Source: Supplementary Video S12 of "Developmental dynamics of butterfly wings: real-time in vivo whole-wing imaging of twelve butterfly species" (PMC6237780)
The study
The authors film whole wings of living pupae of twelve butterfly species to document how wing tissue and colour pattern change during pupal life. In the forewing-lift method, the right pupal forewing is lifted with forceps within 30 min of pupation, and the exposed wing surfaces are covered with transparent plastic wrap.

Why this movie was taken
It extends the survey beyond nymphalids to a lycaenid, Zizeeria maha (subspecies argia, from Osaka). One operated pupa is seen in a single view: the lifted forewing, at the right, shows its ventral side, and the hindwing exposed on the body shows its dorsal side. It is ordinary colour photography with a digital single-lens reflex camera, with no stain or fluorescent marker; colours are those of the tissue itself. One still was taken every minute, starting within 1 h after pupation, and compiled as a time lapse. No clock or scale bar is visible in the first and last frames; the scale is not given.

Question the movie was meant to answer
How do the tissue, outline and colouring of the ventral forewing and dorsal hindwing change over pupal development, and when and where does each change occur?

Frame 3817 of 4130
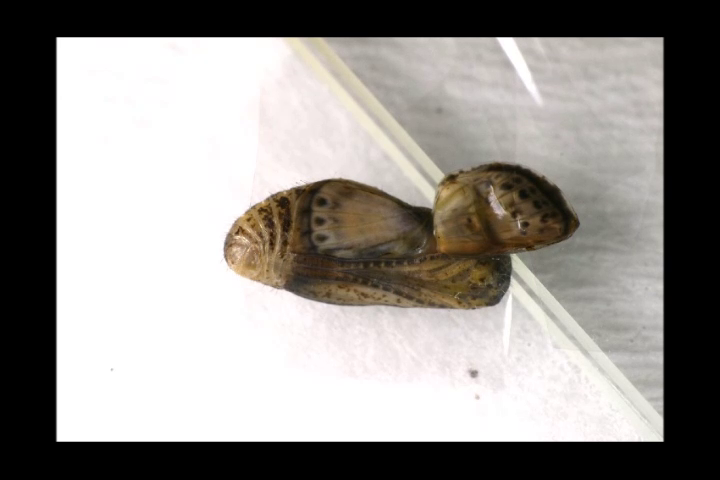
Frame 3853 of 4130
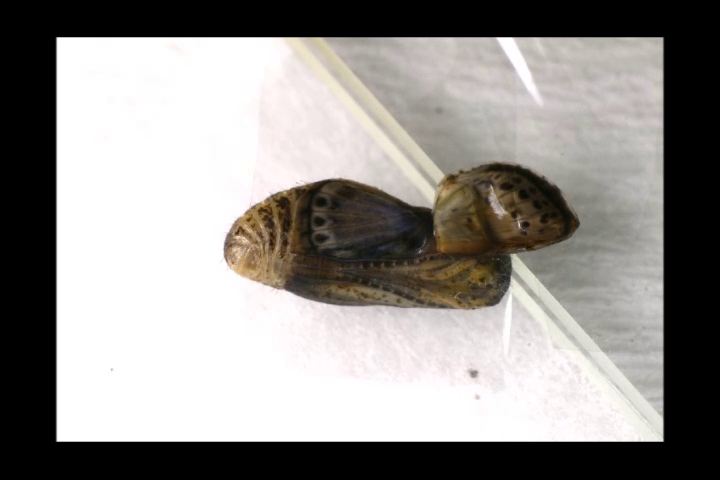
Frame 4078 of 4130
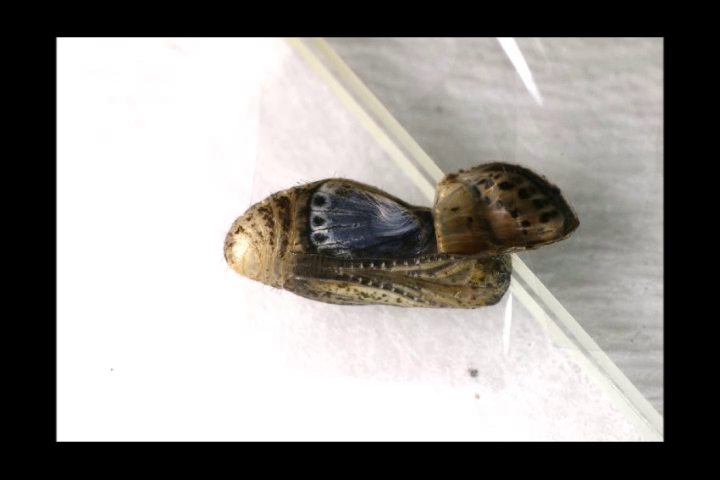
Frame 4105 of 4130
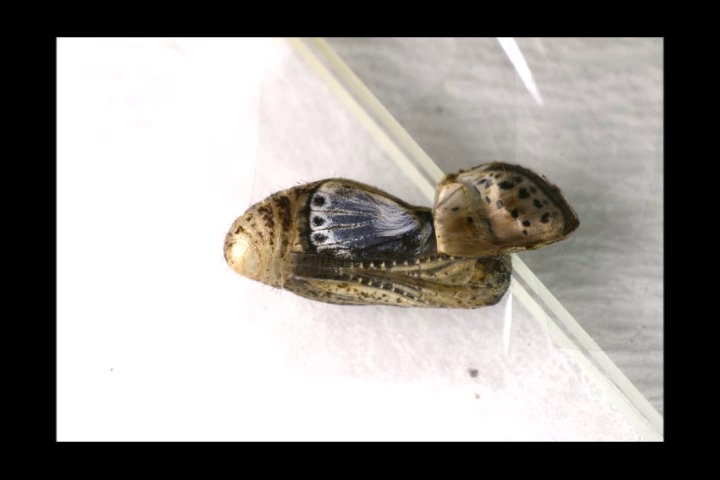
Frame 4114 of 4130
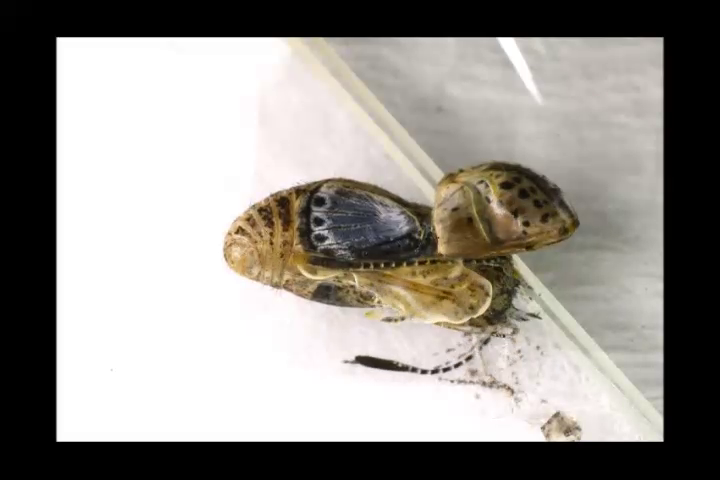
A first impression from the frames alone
A blue-violet colour is visible before the wing dries, then changes suddenly to silvery blue. Blue-violet appears at the base as melanin spreads and deepens to near-black blue by about 3965. The blade turns silvery blue only at about 4068-4078. Flooding a chitin-air lattice normally lowers its reflectance and shifts its colour to longer wavelengths, so a blue this early is not trivially expected if the scales are fully liquid-filled. Gas could already occupy the scale lumens, a wet thin lamina could reflect blue, or the unfinished lattice could have a shorter spacing. Camera rendering of a dark surface could add a blue cast. Two optical stages are seen; their structural cause is inferred.

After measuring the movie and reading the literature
One butterfly hindwing turns blue, later silver
In one living pale grass blue pupa the hindwing becomes a dim dark blue as its black pigment forms, and four to seven hours later a wave of mostly colourless brightening, which also passes over the rest of the pupa, turns it silvery blue.

Two limits come first. Nothing in this movie can test why the wing is blue or whether it is wet: that needs spectra, wetting or electron microscopy. And the long interval between blue and silver is seen on one hindwing, in one of three movies of this species.

On that hindwing both steps are real. As black pigment spreads, the yellowish blade darkens. Near the base blue overtakes red at frame 3851, later than the 3809 first reported, and the change reaches the distal blade by about 3949. The blade then stays dim blue, 14,18,23 at mid-wing. From about 4047-4061 at the costal base, and at 4068-4075 over most of the blade, it turns silvery. At about two minutes per frame (inferred), the interval is seven hours at the base and four distally.

The blue is not how this camera renders every dark surface. The equally dark margin and eyespots are neutral or warm, and at matched brightness most blade pixels are blue while few others are. The black hindwing of one copper butterfly, filmed with the same imaging system, never turns blue.

The other two Z. maha movies speak against generality. In S14 the forewing's blue is weak, exceeds red only about an hour and a half before silvering, and strengthens when the abdomen is already paling; its base never passes red. In S13 blue never exceeds red, though that wing is brown and poorly suited.

The silvering is mostly added near-white light: brightness rises 18 to 20-fold, the blue excess 2.5 to 5-fold. Abdomen brightens first, lifted forewing last, so the event belongs to the whole pupa. Fluid withdrawal and air entry would explain it but are inferred.

The first reader's puzzle, that a flooded scale should not look blue, applies to a chitin-air lattice. A single chitin film dims in fluid but keeps its wavelength, and such films colour Junonia butterflies. The ordinary reading is a dim scale reflector revealed by melanin and later brightened. Scattering by cloudy tissue over melanin is the main rival, weakened but not removed. Gas-filled lumens are neither needed nor excluded.

The paper already states that bluish structural colour emerges on the dorsal forewing before emergence, and prints this hindwing's dark-blue and silver panels without comment. What is left is small: the two steps timed on one hindwing, and the finding that the second adds mainly white.

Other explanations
1. Tyndall-type scattering by thin cloudy tissue, cuticle or fluid over dark melanin, about 22%. For: blue appears exactly as melanin darkens the background. Against: equally dark margin, eyespots and L. phlaeas hindwing (21,21,16 at 5051) are not blue. Caveat: L. phlaeas is one pupa of another species, with a slightly warmer background (B-R -12).
2. Bluish sheen from smooth surface or wrap, about 8%. For: soft bright patch near the base. Against: blue covers mid-blade and stops at eyespots and margin.
3. Camera cast in shadows, about 5%. For: low levels, compression. Against: matched-brightness pixels and background are warm.
4. Gas already in lumens, or an unfinished lattice of shorter spacing, about 10%. Not tested, not excluded, not needed.
5. Stage 2 only: silver solely from cuticle lifting. Whole-body brightening fits; the 2.5 to 5-fold gain in blue excess and the streaked pattern suggest more, but do not exclude it.

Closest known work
Nearest, opened: PMC6237780 (source). Same species and method; already reports bluish structural colour on the dorsal forewing during colouration, before emergence. Left as new: measured blue and silver times on one hindwing, and the near-neutral colour of the silvering.
PMC8320941 (opened): Z. maha pupal imaging; colouration section covers forewing spots; no structural blue timing in passages read.
PMC3931798 (opened): J. orithya live hindwing and pigment order; no blue-then-silver account in passages read.
PMC7138606 (opened): lower-lamina thin film makes blue in adult Junonia scales; index matching removes it.
PMC6566255 (opened): liquid in lycaenid air voids alters reflectance, swelling red-shifts it; adult Albulina.
PMC11106069 (opened): actin and structural colour in staged pupal scales; no live colour transition in passages read.
PMC6876796 (seen in search only, not opened): P. icarus blue after pupal cooling, judged on eclosed adults.

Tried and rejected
White-balance drift: background steady. Exposure jump at silvering: background changes by about 1% or less in linear units. Shadow cast: matched-brightness pixels elsewhere are warm. A general blue over any black wing: absent in L. phlaeas. Replication of the long gap: failed in S14 and S13; S13 is also a poor test because its hindwing stays brown and its background is bluish (B-R +8). An across-the-board 'seven hours': withdrawn, true only near the base. Literature search gave no direct match, limited to openly licensed titles and abstracts.

